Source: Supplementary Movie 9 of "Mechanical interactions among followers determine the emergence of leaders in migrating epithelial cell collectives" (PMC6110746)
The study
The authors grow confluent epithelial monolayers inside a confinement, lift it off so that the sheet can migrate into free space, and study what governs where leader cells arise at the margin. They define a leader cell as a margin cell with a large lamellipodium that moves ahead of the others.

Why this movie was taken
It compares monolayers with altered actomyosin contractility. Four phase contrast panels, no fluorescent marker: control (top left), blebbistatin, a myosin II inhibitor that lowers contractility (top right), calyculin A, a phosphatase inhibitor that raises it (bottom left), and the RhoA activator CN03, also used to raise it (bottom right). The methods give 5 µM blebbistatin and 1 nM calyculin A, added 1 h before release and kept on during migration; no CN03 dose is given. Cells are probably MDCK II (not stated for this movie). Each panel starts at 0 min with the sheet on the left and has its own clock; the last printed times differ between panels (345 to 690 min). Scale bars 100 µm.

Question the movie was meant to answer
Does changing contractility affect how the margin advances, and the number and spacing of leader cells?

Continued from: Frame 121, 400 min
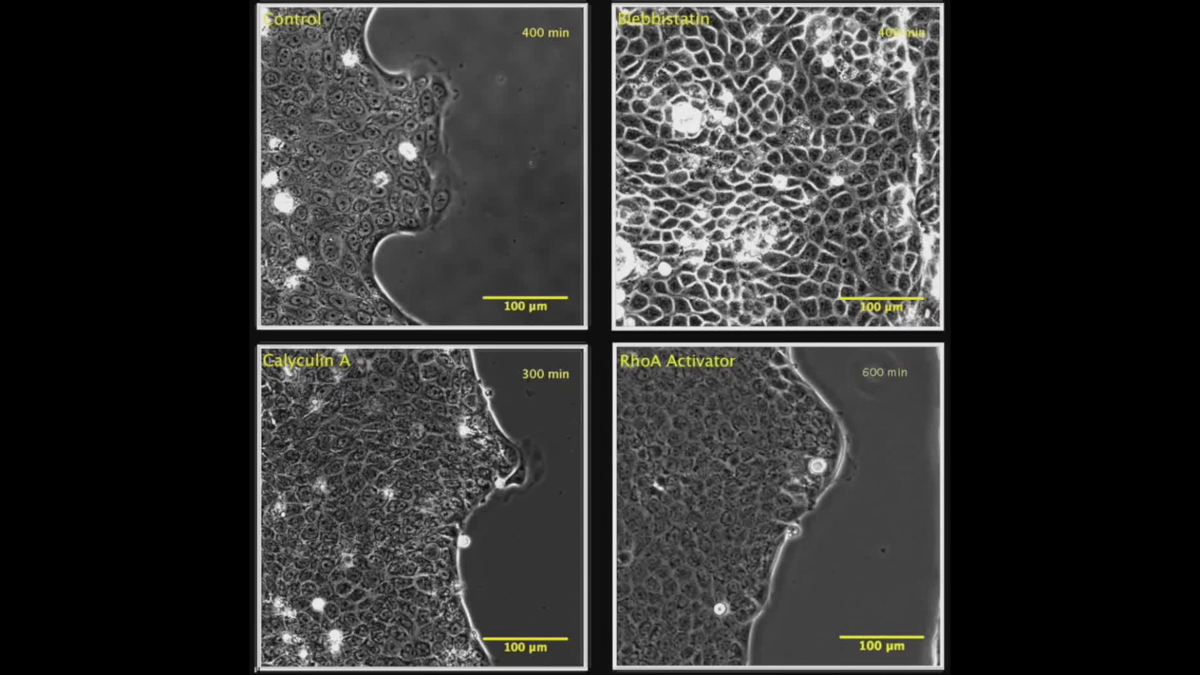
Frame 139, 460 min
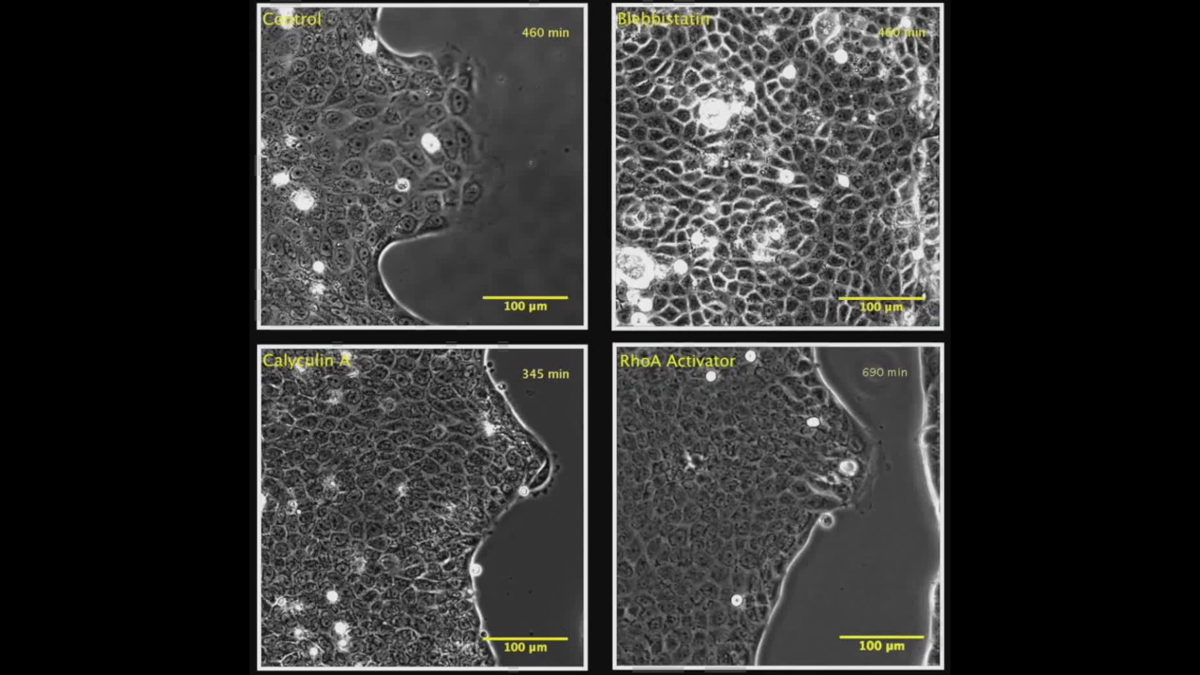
RhoA-activated cells finally make a leader front, at the apex that had stalled for hours. The apical fringe grows from 630 min, and by 690 min the bright edge has broken into a broad, thin lamellipodium. Cells at the apex gain about 40 µm, against 10–30 µm along the flanks. My "leaderless" reading thus described a delay. An opposing margin is also now approaching.

Control finger cells gain about 35 µm, followers 20–28 µm and concave arcs only 5–15 µm. The two protrusive sites merge into one halo-free front, and cells behind it flatten and enlarge, probably stretched by spreading.

In calyculin A, the leader's body advances about 30 µm in 45 min while its fan shrinks to a fringe under a bright edge, so the body catches up with its protrusion. Blebbistatin-treated cells slow near the seam (about 8 µm). Cells within roughly 100 µm of it become rounder, from about 1.45 to 1.35 times longer than wide, while those far behind still gain 20–25 µm and stay elongated. Either relaxing stretch or compression by the arriving followers could round them.

Leaders thus form in all four sheets: first in the control, next under blebbistatin, latest where contractility is raised. Single fields with different packing cannot establish their number or spacing.

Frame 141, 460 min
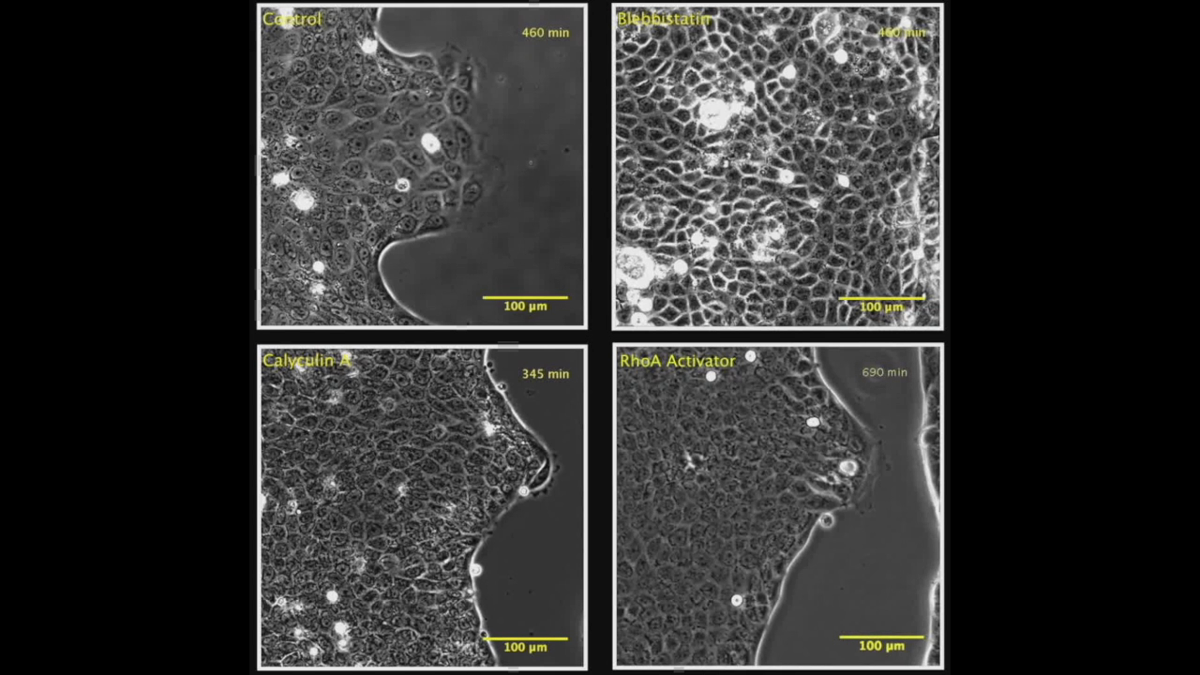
The cells add nothing new here: all four clocks hold at their last values (460, 460, 345 and 690 min) and no cell moves or changes shape, so this is a held final image, not a biological arrest.

The endpoint shows one control finger with a broad protrusive front, a blebbistatin sheet abutting its neighbour along a seam, and a single outgrowth under each contractility-raising drug. Before its gap closed, the blebbistatin margin had two broad lamellipodia about 150 µm apart and a third, smaller thin-edged site at the border of view, and it advanced along nearly its whole length. That fits lower tension leaving more of the edge free to protrude. In other work, blebbistatin-treated MDCK cells formed protrusions at concave as well as convex edges [PMC12527913], which agrees. Still, one field per condition cannot establish leader number or spacing.

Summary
Cells in these sheets probably crawl by actin-driven lamellipodia, while myosin tension carried through junctions couples them and may restrain the free edge. All four sheets started cohesive and leaderless. In the control, one site bulged from 40 min, with a thin fringe, and formed a lamellipodium at 80–120 min. It became a multicellular finger about 190 µm beyond the starting edge by 460 min, while smooth concave arcs beside it gained only 50–60 µm. One follower in it probably died and was extruded at 160–180 min. Blebbistatin-treated cells advanced along nearly the whole margin (about 140 µm or more by 280 min), interior cells included. One lobe spread a thin fan at 100–140 min, withdrew it, and rebuilt it by 220–240; another made a broad lamellipodium by 140. They met the opposing sheet from 340 min and closed the gap in view by 400. In calyculin A the edge advanced smoothly until one site protruded from about 150 min, with a clear lamellipodium by 180 and a leader by 210. RhoA-activated cells formed a wedge by 180–270 min, rounded into a dome, and made a broad lamellipodium only at 630–690 min. Every sheet stayed cohesive.

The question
Partly for margin advance, and not securely for leader number or spacing. With blebbistatin the margin advanced more evenly and further than the control's concave arcs (180–280 min), and two lamellipodia arose about 150 µm apart, with a smaller thin-edged site at the border of view. Control, calyculin A and RhoA activator each ended with one main outgrowth (final frames). This suggests that lower contractility permits more, closer protrusive sites, in line with blebbistatin-treated MDCK cells protruding even at concave edges [PMC12527913]. Raised contractility shows later leaders but no clear change in number. One field per condition, a view only about 400 µm long, different packing and early gap closure limit this. The control margin also curves outward at the field's lower edge from about 160 min, so another finger may lie out of view.

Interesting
First, leader sites differed in what grew first. The control bulged 15–20 µm with only a thin fringe before its fan, and the RhoA-activator dome preceded its leader by hours, but in calyculin A a fan about 25 µm deep stood on a bulge of 10 µm or less. Leaders may therefore start mainly by follower force or by their own protrusion. Confidence is low, because a thin fringe was present early in both the control and calyculin A. Traction microscopy with an actin reporter, plus ablating followers before the bulge, would test it.

Second, the two contractility-raising drugs behaved differently, and the order reversed with time. In the first 90 min most of the RhoA-activator margin gained about 35–45 µm, against 20–35 µm in calyculin A. By about 350 min the calyculin A margin away from its leader had gained about 125 µm, against roughly 75–90 µm on the RhoA-activator flanks. Calyculin A inhibits phosphatases of types 1 and 2A [PMC3496997], which act on many proteins, but its crowded sheet could also matter. The difference is clear, its cause is not. Density-matched sheets with phospho-myosin and traction measurements would help.

Third, after contact under blebbistatin (360–460 min), slowing spread from the seam backward, and cells within roughly 100 µm of it rounded while distant followers stayed elongated and kept moving. Either residual tension relaxes near the seam or arriving followers compress those cells. Confidence is moderate for the pattern, low for the cause. Monolayer stress mapping and laser cuts of junctions before and after contact would distinguish these.

